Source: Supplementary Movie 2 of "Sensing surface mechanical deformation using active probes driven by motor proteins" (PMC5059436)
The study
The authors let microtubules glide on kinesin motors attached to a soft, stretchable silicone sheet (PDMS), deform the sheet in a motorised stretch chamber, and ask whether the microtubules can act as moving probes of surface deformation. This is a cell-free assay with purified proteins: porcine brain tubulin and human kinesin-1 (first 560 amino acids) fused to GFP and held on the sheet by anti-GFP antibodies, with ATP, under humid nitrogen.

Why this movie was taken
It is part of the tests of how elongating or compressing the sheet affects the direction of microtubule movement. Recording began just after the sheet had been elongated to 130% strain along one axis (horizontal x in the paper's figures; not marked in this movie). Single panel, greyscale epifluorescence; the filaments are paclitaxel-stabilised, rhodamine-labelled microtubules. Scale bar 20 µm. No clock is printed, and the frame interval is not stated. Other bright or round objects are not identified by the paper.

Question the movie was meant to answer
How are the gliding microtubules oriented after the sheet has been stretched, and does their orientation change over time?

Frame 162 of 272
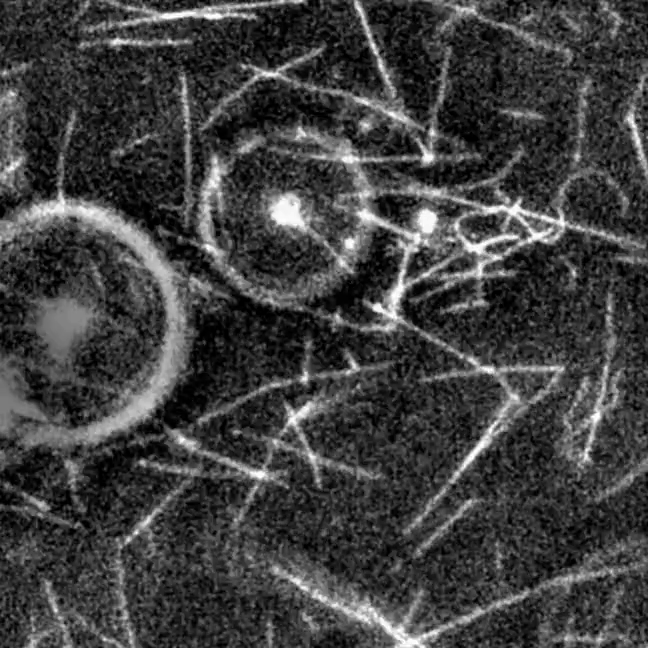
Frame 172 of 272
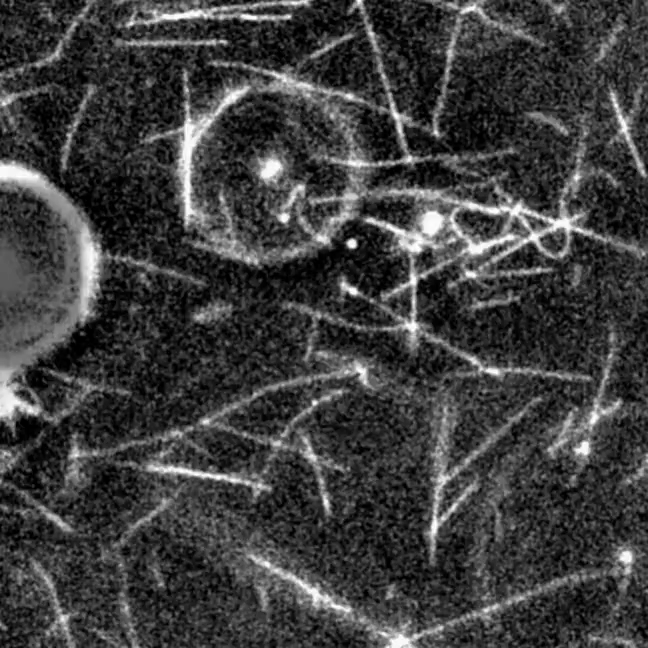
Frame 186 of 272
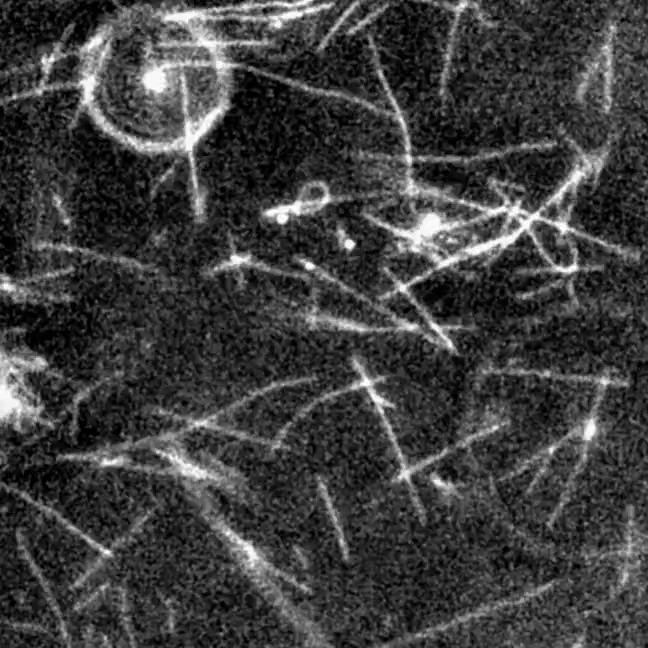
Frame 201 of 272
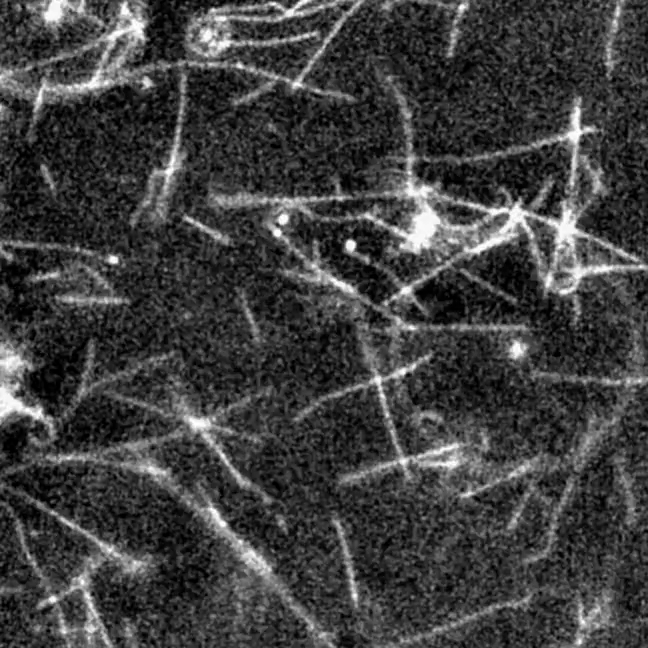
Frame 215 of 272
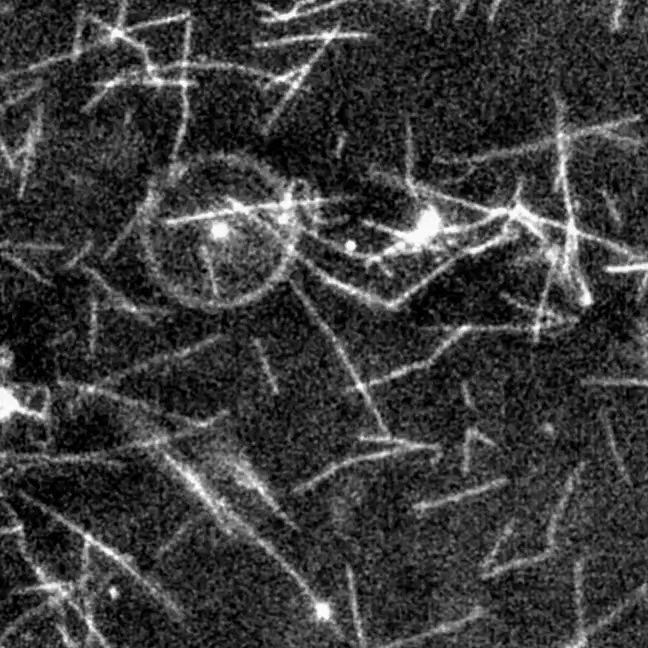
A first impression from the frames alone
A bright particle rides a microtubule's leading end for about 35 µm, marking one filament's path through the hub. Seen: a compact bright dot can be followed in the close-ups at 162, 168, 172, 184, 186, 191, 199, 201, 206, 222, 229, 234, 245, 252, 258 and 268 (less clearly at 214). From 184 on it sits near the front of an oblique filament. By eye it moves about 35 µm in 106 frames, about 0.33 µm per frame, matching the gliding pace and far steadier than the drifting bodies. The notes describe the filament leaving the hub but not the dot. Established: only a motor-driven filament should carry an attached particle at gliding speed along its own axis. Inference: the dot is a tubulin aggregate, bright segment or debris carried as cargo. It gives a rare long record of one identified filament. Its path steepens gradually from about 30° to about 45-50° from the field's horizontal, so this filament turned slowly away from horizontal rather than in one jump. It also kept its pace through the hub, so the hub does not hold every filament.

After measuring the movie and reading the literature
Bright speck rides a gliding microtubule's front end
In one movie, a bright speck about 2 µm behind the front of one gliding microtubule can be followed for about 76 µm, twice as far as first noticed, and shows that this filament wandered back and forth in direction instead of turning steadily away from the stretch axis.

In a gliding assay the filaments look alike and keep crossing, so one that carries its own mark is useful. The first reader saw such a mark: a bright dot near the front of an oblique microtubule. The pixels bear this out, for one dot on one filament.

The movie holds 57 different pictures, each repeated 4-5 times. The dot is present in all 23 from frame 162 to 268 and covers 35.7 µm, as claimed. It can be followed back to frame 53, at the right edge, giving 46 pictures and 76 µm. It stays about 2 µm behind the tip (IQR 1.64-2.16 µm) and moves 1.69 µm per picture against about 1.8 for the ends of three other filaments. The body lies on the dot's past path in 133 of 161 windows, against 21-30 for shifted paths. An automatic detector finds this dot alone in the movie, with no track in 30 shuffles. So a speck fixed to one motor-driven filament is the best reading, about 93%. What the speck is cannot be told, because its core is clipped.

The compression movie has no such dot at the same setting, which recovers 10 of 10 pasted copies; a looser setting gives one short, untested candidate.

Two inferences do not hold. First, the filament did not turn slowly away from horizontal. Its heading went from 33 to 57 degrees, back to 30, and up to 50; the overall trend is nil (0.01 degrees per picture, p = 0.94). The last stretch alone does steepen, but as one leg of a wandering path, as expected from the paper's path persistence of about 125 µm.

Second, it is no test of whether the hub holds filaments. The dot passed 1.8 µm beside the stationary spot around frames 201-205, before the hub brightened at 215. Just after, it slowed to about 1.1 µm per picture for two steps while crossing another filament; a similar slow step happens far from the hub at frame 77. At 220-244 the line behind the tip bows some 1.3-2.1 µm towards the spot and lies on the path again by 253-258. The body may have been briefly caught there, or another filament lay in the same place; this is untested.

The source paper reports speed, persistence, pausing, detachment and loss of alignment for the population, with no marked filament. Marking or loading gliding microtubules is established. The result is real, ordinary and mildly useful as a long single-filament track.

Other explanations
1. Floating particle passing over filaments: rejected (<3%). Lead distance stays near 2 µm and the body lies on its past path (133 of 161 windows).
2. Dot hopping between filaments: about 3%. Only the crossings (124-129, 215-220) leave room; speed and lead distance are similar before and after.
3. Bright lattice segment or overlapped short microtubule, not a bound particle: cannot be separated (about 35%). The dot is only slightly wider than the body, and clipping broadens bright objects.
4. Motor cargo walking on the filament: unlikely (<3%); it would change its distance from the tip.
5. Stretch-related slow turning: not supported; whole-path trend is zero, though the last 23 images alone do trend. One filament could not show it in any case.
6. Slow steps at 215-220 are only centroid errors at the crossing: possible (about 35%). For it: the dot is hidden there, and a single slow step also occurs elsewhere (0.88 µm at frame 77), so slow steps are not special to the hub. Against: the whole gap from 205 to 225 is short (50 px in four steps against about 62 expected; my sum).

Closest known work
Nearest opened: PMC5059436 (source): same assay, ensemble speed, persistence and pinning; no single marked filament.
PMC11969655 (opened in passages): says following individual gliding microtubules is tedious and error-prone at crossings, and marks single microtubules by bleaching; same aim, deliberate pattern instead of a chance speck. It cites older work in which gliding microtubules carry quantum dots and virus particles.
PMC8866476 (opened in passages): gliding paths fluctuate with persistence 0.1-0.5 mm and bodies follow the leading tip; same behaviour, mostly simulation.
PMC6510761 (opened in passages): motor spacing under gliding microtubules; no tip marker.
PMC4569553 (abstract only): fluorescent speckles in gliding microtubules. PMC13159159 (abstract only): kinesin-driven buckling of microtubules in vitro.
Left as new: only this one 76 µm track on a stretched sheet, and the untested bow at the spot. No new kind of behaviour.

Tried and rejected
Brightness of the dot over time: useless, display-clipped. Automatic lead distance: fails where a filament lies ahead, so the median is quoted. Nearest-neighbour speeds of the floating bodies: mostly mismatches, so 'steadier than the drifting bodies' was not measured. End tracking of four further lines (d, e, f, h): erratic, ends hit other filaments or window edges, dropped; a, b and b2 are the same filament. The first shuffle test at a strict setting was uninformative and was replaced by one at the setting that finds the dot. The loosest setting in the compression movie gives chance tracks in some shuffles (mean 0.07). Tail length judged by eye only (about 20 µm) and not used.

